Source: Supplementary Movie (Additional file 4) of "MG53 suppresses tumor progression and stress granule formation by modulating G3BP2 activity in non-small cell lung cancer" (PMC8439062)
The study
The authors use mice, patient tissue and cultured human lung cancer cells to ask how MG53 (TRIM72, a TRIM-family protein known for cell membrane repair) relates to G3BP2, a main component of stress granules, which are cytosolic assemblies of RNA-binding proteins and silenced mRNA that form under stress.

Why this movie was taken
To follow both proteins in living cells under oxidative stress. A549 cells (human lung cancer line) were transfected with G3BP2-GFP (green) and RFP-MG53 (red); 24 h later they were given fresh medium with Hoechst 33342 (blue, nuclei), and 0.5 mM arsenic trioxide (ATO) was added at the start of imaging. Nikon A1R laser confocal microscope, one image every 5 min. Three panels, unlabelled; from the colours, left is G3BP2-GFP, middle RFP-MG53, right the merge with Hoechst (yellow = green and red overlap). Cells with only blue signal show no visible tagged protein. No clock or scale bar is printed.

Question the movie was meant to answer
Where in the cell are G3BP2 and MG53 over time after ATO is added, and does the distribution of either one change?

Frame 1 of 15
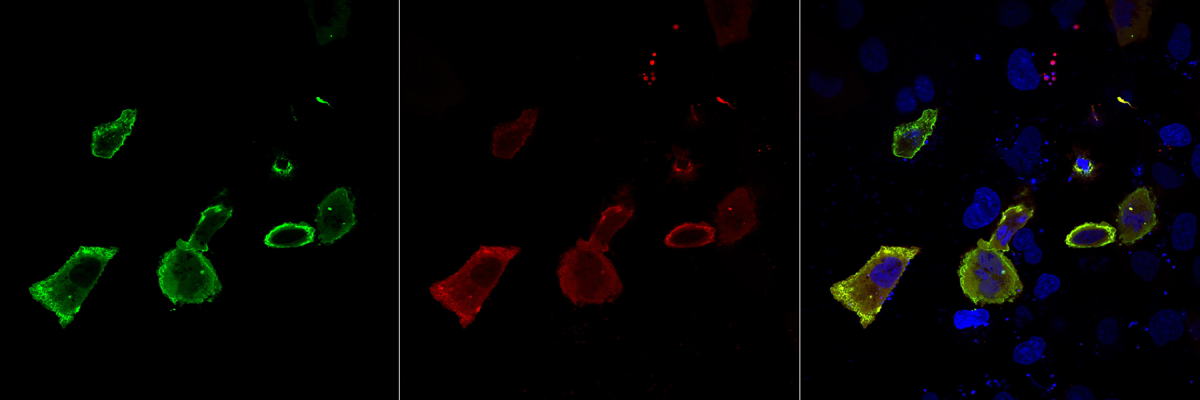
These A549 lung cancer cells carry two tagged proteins that normally do different jobs. G3BP2 is an RNA-binding protein, usually dispersed in the cytosol. In other work, arsenic stress blocks translation initiation through eIF2α phosphorylation, and the mRNA released from ribosomes drives G3BP proteins to condense into stress granules, typically within tens of minutes. MG53 is known from muscle and other cells to respond to oxidation and help bring vesicles to damaged membrane. Arsenic trioxide therefore challenges both proteins, and the question is whether either relocates, and whether they do so together.

At the start, the transfected cells show no widespread stress-granule assembly: G3BP2-GFP fills the cytoplasm and is concentrated along the ruffled cell margin, with only occasional bright puncta. RFP-MG53 shares this cytoplasm and margin but is spread more evenly through the interior, and both are lower over most nuclei. The edge enrichment is unusual for G3BP2; MG53 binding or overexpression might hold it there, or folded membrane may simply pack in more cytoplasm. One cell with weak MG53 still has a strong G3BP2 rim, so abundant MG53 may not be required. Expression varies widely, many neighbours show only Hoechst-stained nuclei, and a small, shrunken cell with a compact nucleus is probably already unhealthy.

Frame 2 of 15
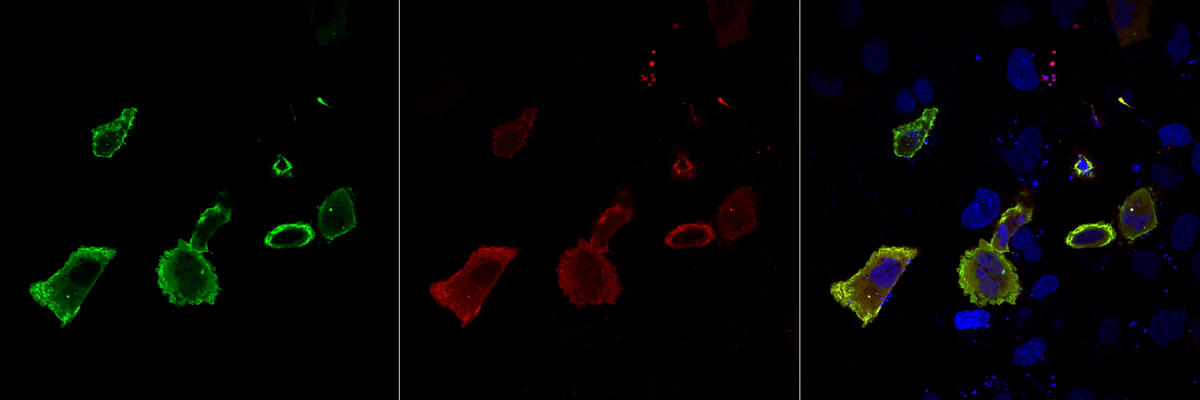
The cell edge responds before the cytosol over these first five minutes. The multinucleate cell reshapes its margin from fine folds into blunt, scalloped lobes, and G3BP2 and MG53 both follow the new outline. The nearby cell beside the ring-shaped one also gains a sharper G3BP2 rim. Rapid remodelling like this probably reflects actin-driven ruffling or local retraction. Arsenic or the medium change could have prompted it, but ruffles also turn over on this timescale without stress, and a small focus shift could sharpen a rim.

Widespread stress granules have not formed: G3BP2 remains diffuse in most interiors, with a few isolated puncta. The cell with weak MG53 carries several small G3BP2 puncta inside, but it already had about as many at the start, in somewhat different places. They therefore look like mobile bodies present before arsenic could act, rather than new condensates. MG53 shows no clear redistribution apart from following the moving margin.

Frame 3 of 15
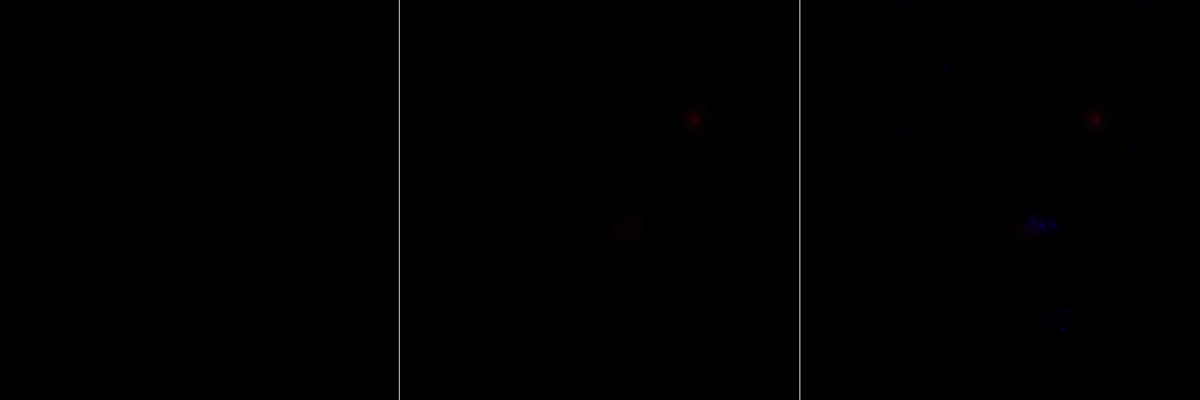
At about ten minutes of arsenic, the state of the two proteins cannot be read. G3BP2, MG53 and the Hoechst-stained nuclei all vanish together, including nuclei of untransfected neighbours. No plausible stress response would clear two different proteins and the DNA stain from every cell within five minutes, so the optical plane has most likely left the adherent cells, probably passing above them. This is not evidence of degradation, cell death or detachment.

What remains fits that reading: a diffuse MG53 patch beside the narrow cell that touches the multinucleate one, with blurred Hoechst next to it, and a brighter, blurred MG53 spot over the small clump of Hoechst-stained debris, about one cell's width from the shrunken cell. These are probably floating material or the tops of rounded, dying cells. The MG53 left with almost no G3BP2 does not show that the proteins separated, since little of any cell is sampled. The focal instability also makes a plane shift a stronger alternative for the sharper rims seen five minutes earlier.

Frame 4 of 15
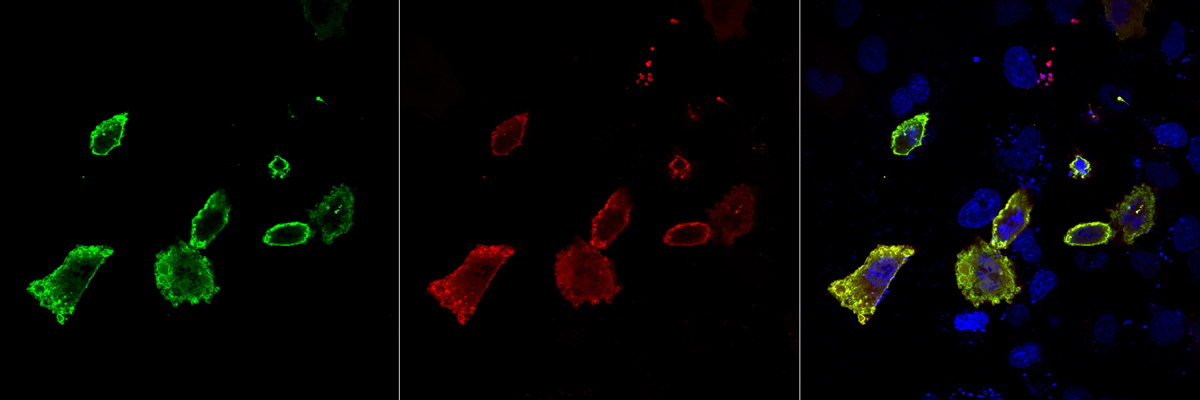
By about fifteen minutes of arsenic, both proteins are more strongly cortical in several cells, and widespread stress granules have not formed. The cells and their nuclei return in place, confirming that the blank frame was lost focus.

G3BP2 now traces thin outlines around rounded lobes and rings at the edges of the multinucleate cell and the broad, angular cell. Several larger rings keep cytosol-like signal inside, so they are probably membrane blebs or folds rather than fluid-filled vacuoles. Such thin outlines favour G3BP2 sitting at or just beneath the membrane. Arsenic might drive blebbing through cortical actin, but many cells change together and nuclei show different internal detail, so a new focal plane may reveal existing lobes.

MG53 joins the edge in two cells. In the narrow cell, where it was nearly even, it now forms a rim more than one and a half times brighter than the interior. The weak-MG53 cell has pulled in its long process, losing about 14% of its area, and its MG53 and G3BP2 rims have both brightened. Contraction that thickens the cortex could explain this without specific recruitment. Its few puncta have not clearly multiplied.

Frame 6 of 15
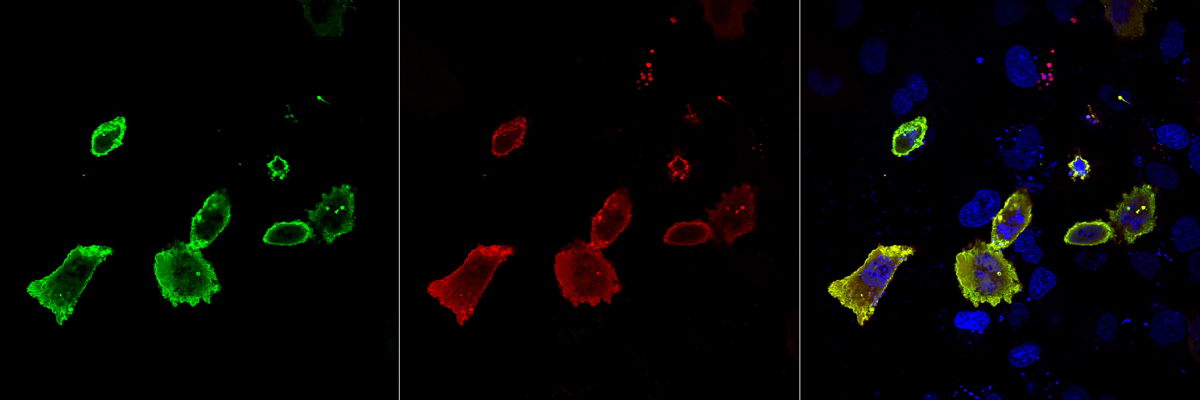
Between about fifteen and twenty-five minutes of arsenic, the cells keep remodelling their surface while a few bodies holding both proteins become clearer inside. The multinucleate cell loses its large G3BP2-lined rings first, leaving a broad, even patch of cytoplasm, and the broad, angular cell then smooths its lobes. Loss of the rings within minutes fits bleb retraction or unfolding of the membrane, though a slow focal drift could contribute. The weak-MG53 cell draws in a little further, and its rim thickens as both proteins brighten there, probably through continued cortical contraction.

G3BP2 and MG53 share a bright spot beside the narrow cell's nucleus, more distinct than before, and three spots in the cell next to the ring-shaped one, which already held one bright shared spot when arsenic was added. These could be early condensates, but the shared spot in the multinucleate cell resolves into a small hollow ring, more like a vesicle than a stress granule. The narrow cell's foot also contains small Hoechst-stained bodies outside the nucleus, perhaps engulfed debris. Most cytosolic signal stays diffuse, so widespread granule assembly is still absent, and neither protein has separated from the other.

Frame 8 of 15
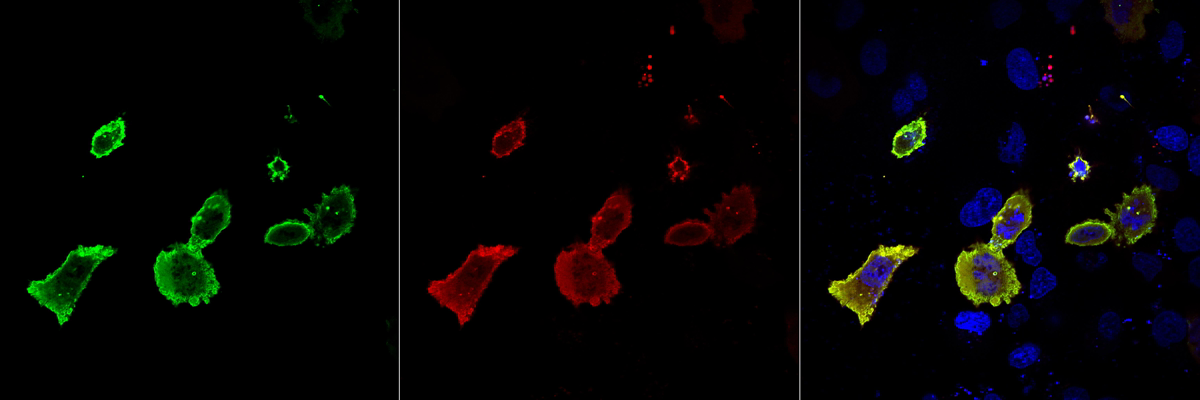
By thirty-five minutes of arsenic, an untransfected cell near the narrow cell has begun to fail: its Hoechst-stained nucleus keeps its size at thirty minutes, then loses roughly half its area in five while a neighbouring nucleus stays constant. The scattered Hoechst-stained specks around it also disappear, so the whole cell is probably contracting or rounding up rather than the field losing focus.

G3BP2 and MG53 still share the cortex and diffuse cytosol, and the candidate early condensates are not growing. In the cell next to the ring-shaped one, one of three bright shared spots fades while the other two persist at similar size. Stress granules under sustained stress would be expected to multiply and enlarge, so these are more likely vesicles or other stable bodies. The multinucleate cell's hollow ring stays put, supporting that reading.

The multinucleate cell's jagged edge becomes rounded lobes, and the cell beside the ring-shaped one extends a small protrusion toward it, probably through cortical actin. Beside another untransfected-looking nucleus, stable MG53 bodies, some overlapping Hoechst, lack G3BP2. They may be lysosomes, where acid quenches GFP more than RFP, so they do not show the proteins separating.

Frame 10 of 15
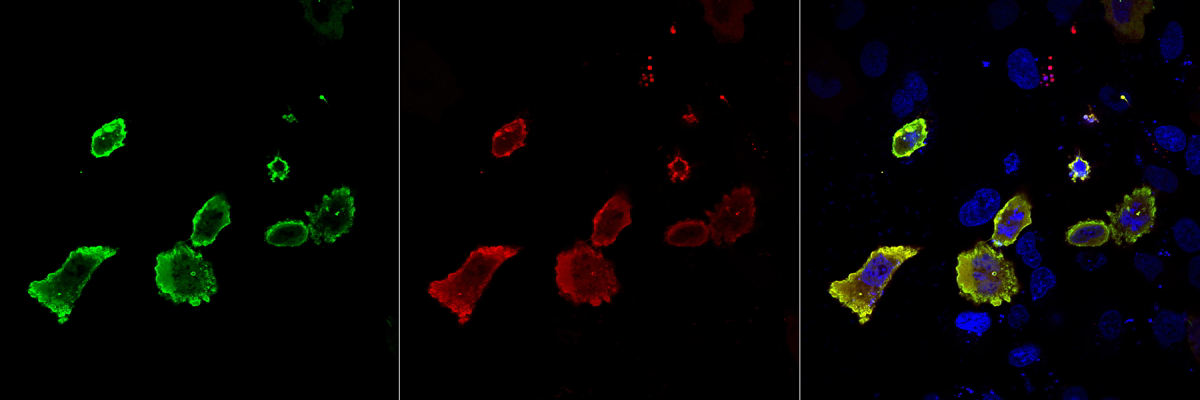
Forty-five minutes into arsenic, the stress shows in cell shape, attachment and one condensing nucleus rather than in stress granules. The narrow cell draws in the broad foot joining it to the multinucleate cell, leaving little more than a thin thread by the end, as cortical contraction or loss of adhesion would do. The multinucleate cell's margin on the side away from its smooth cytoplasmic patch breaks into small G3BP2-lined lobes and rings, and the broad, angular cell forms a cluster of blebs at its lower tip. MG53 follows these outlines with G3BP2, so the two do not separate.

The narrow cell's shared spot, steady until now, disappears, which argues against a growing granule, though it could have left the focal plane. The multinucleate cell's hollow ring persists.

The untransfected nucleus that had begun to shrink halves again within five minutes to a small, crumpled form, about a fifth to a quarter of its original area, and its Hoechst signal then becomes brighter while a neighbouring nucleus does not. Smaller and brighter together favour chromatin condensation in a dying cell over mitotic entry, although rounding up would also reduce its cross-section. Arsenic is a likely cause, but one cell cannot prove it.

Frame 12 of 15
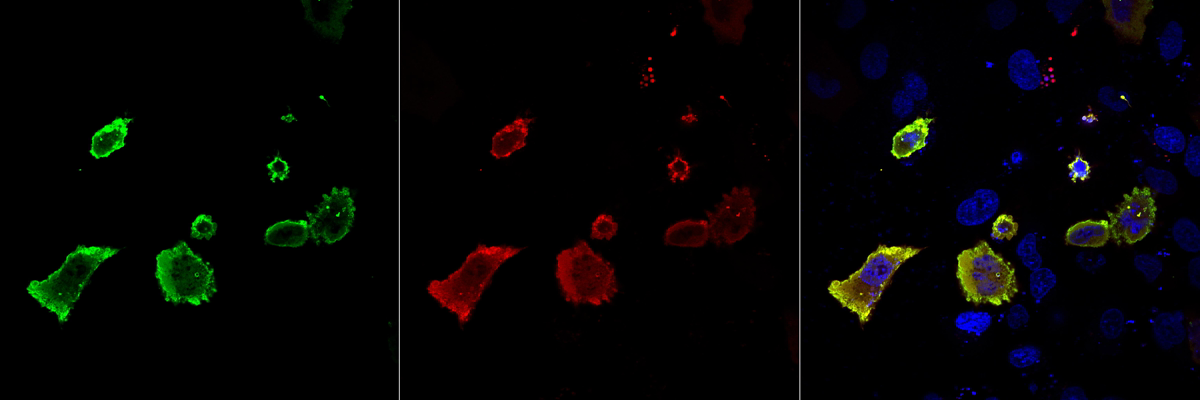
One transfected cell now collapses as though it is dying, about 50 minutes into arsenic. The narrow cell, which had been losing its attachment, loses more than half its area within five minutes, shrinking to a small oval tied by a fading strand, then puts out rounded blebs over the next five. Its Hoechst-stained nucleus shrinks with it and becomes irregular, so apoptosis driven by actomyosin contraction is likely, although rounding up also leaves a smaller cross-section in the focal plane. In other cells, caspase cleavage of the kinase ROCK1 is needed for this forceful contraction and blebbing [PMC8087448].

G3BP2 and MG53 stay together throughout. Both were already enriched in this cell's rim, and they now fill a thick band around the shrunken nucleus and then the blebs, so squeezing of the cytoplasm explains the pattern without specific MG53 recruitment.

The crumpled untransfected nucleus becomes a compact, bright body with small Hoechst-stained pieces beside it, which favours apoptosis over mitosis. The pieces could be nuclear fragments or the specks that surrounded this nucleus from the start. The weak-MG53 cell begins to extend a process again, and the surviving transfected cells keep diffuse cytosol and only a few puncta, with no widespread granule assembly.

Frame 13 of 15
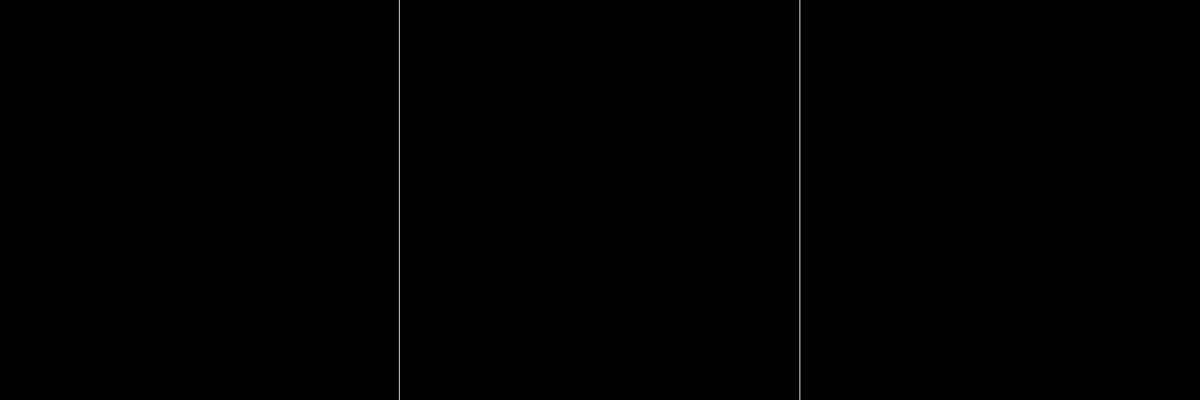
At about an hour of arsenic, the state of the cells cannot be read. G3BP2, MG53 and every Hoechst-stained nucleus disappear together within five minutes, in transfected cells and untransfected neighbours alike. Nothing in the stress response would erase two proteins and the DNA stain from cells that still had intact outlines just before, so lost focus, as at ten minutes, is the likeliest cause, with death and detachment of the whole layer much less so.

The only trace left is a barely detectable signal in the MG53 channel where the crumpled untransfected nucleus lay. If real, it is probably autofluorescence from that dying cell, rounded up high enough to reach this plane, and not tagged MG53, since that cell showed none. It is too weak to bear on MG53's location.

Whether the narrow cell's blebbing continues, and whether late stress granules form in the survivors, stays open until the cells are back in focus.

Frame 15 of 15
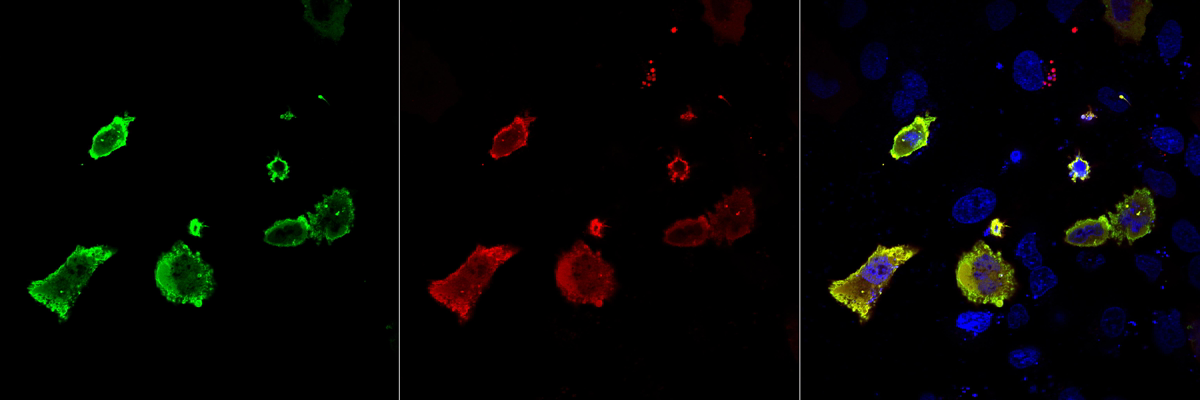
By about seventy minutes of arsenic, G3BP2 and MG53 still lie together at the cortex and in diffuse cytosol, and no survivor has assembled widespread stress granules. The cells return after two blank frames, confirming lost focus.

The narrow cell has gone from blebs to a tiny, spiky remnant, under a third of its starting area, packed with both proteins. Its tiny nucleus supports apoptosis. The Hoechst-stained piece beside it matches the bodies in its foot long before collapse, so it is probably not a shed nuclear fragment. The untransfected nucleus remains compact and bright, so death does not require the tagged proteins. The ring-shaped cell gathers both proteins where it meets its neighbour. In the weak-MG53 cell, which has re-extended a process, total MG53 signal is about twice its starting level, perhaps from continued synthesis or RFP maturation.

In other cells, an hour of 0.5 mM arsenite condenses G3BP, and G3BP1 overexpression alone can seed granules [PMC9138870]. Overexpressed partners such as USP10 can block assembly by binding G3BP [PMC4450067]. Abundant MG53 may likewise hold G3BP2 dispersed or at the cortex, but without a G3BP2-only control, a weak arsenic response or delayed assembly remains possible. Overlap also does not prove binding.

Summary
G3BP2 can condense with stalled mRNA into stress granules, while MG53 is known from other work to respond to oxidation and act at damaged membrane. Here the two shared the cytoplasm and cortex from the start of arsenic treatment. Over 0–25 minutes the transfected cells remodelled their margins into lobes and rings lined by both proteins, then partly smoothed them. A few shared puncta appeared but did not steadily multiply or enlarge. The cell that began with weak MG53 had contracted and gained a brighter MG53 rim by 15 minutes. It was smallest near 30 minutes and later extended a process again.

From about 35 minutes damage became clearer. One untransfected nucleus shrank to roughly a fifth of its area between 30 and 45 minutes and brightened, as condensing chromatin does. The narrow cell lost its attachment, collapsed and blebbed by 55 minutes, and was a compact remnant at 70 minutes, probably through apoptosis. Other transfected cells survived with diffuse cytosol and no widespread stress granules. Signal loss at 10 and 60–65 minutes was probably lost focus, because the cells returned in place.

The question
Partly answered. G3BP2 and MG53 overlap in the cytoplasm and at the cell edge throughout (frames 1, 8, 12 and 15), with G3BP2 usually more concentrated at the edge. Neither moves into widespread granules nor clearly separates from the other by 70 minutes. Changes are local: MG53 gains a stronger rim in the initially weak cell and the narrow cell (frames 2 to 4), while the ring-shaped cell's rim softens (frames 1 to 15). Contraction and focal shifts could explain these. In the weak cell, total MG53 signal also roughly doubles over the movie while G3BP2 rises less, so its later brightening is not only redistribution. Frames 3, 13 and 14 are uninformative. Without G3BP2-only and untreated controls, the movie cannot show that MG53 prevents granules, and overlap does not prove binding.

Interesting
G3BP2 outlines lobes and rings at the cortex, unusual for a cytosolic RNA-binding protein. MG53 might tether it there, or thin cytoplasm around folds might look enriched. I am moderately sure of the pattern but unsure of the cause. Imaging G3BP2 with a membrane dye and free fluorescent protein, with and without MG53, would test this.

Arsenic may stress the cortex and kill some cells without visible granule assembly, although an hour of 0.5 mM arsenite induces granules in other cells [PMC9138870]. The deaths are likely real, but their link to arsenic is uncertain because one small cell looked unhealthy at the start. Untreated cells, a caspase reporter, a myosin inhibitor and eIF2α-phosphorylation staining would separate toxicity, contraction and a weak stress response.

Stable bodies beside an apparently untransfected nucleus show MG53-channel signal without G3BP2. They may be lysosomes where acid quenches GFP, autofluorescent material or engulfed debris; confidence is low. LysoTracker, an untransfected control and an acid-stable G3BP2 tag would distinguish these.

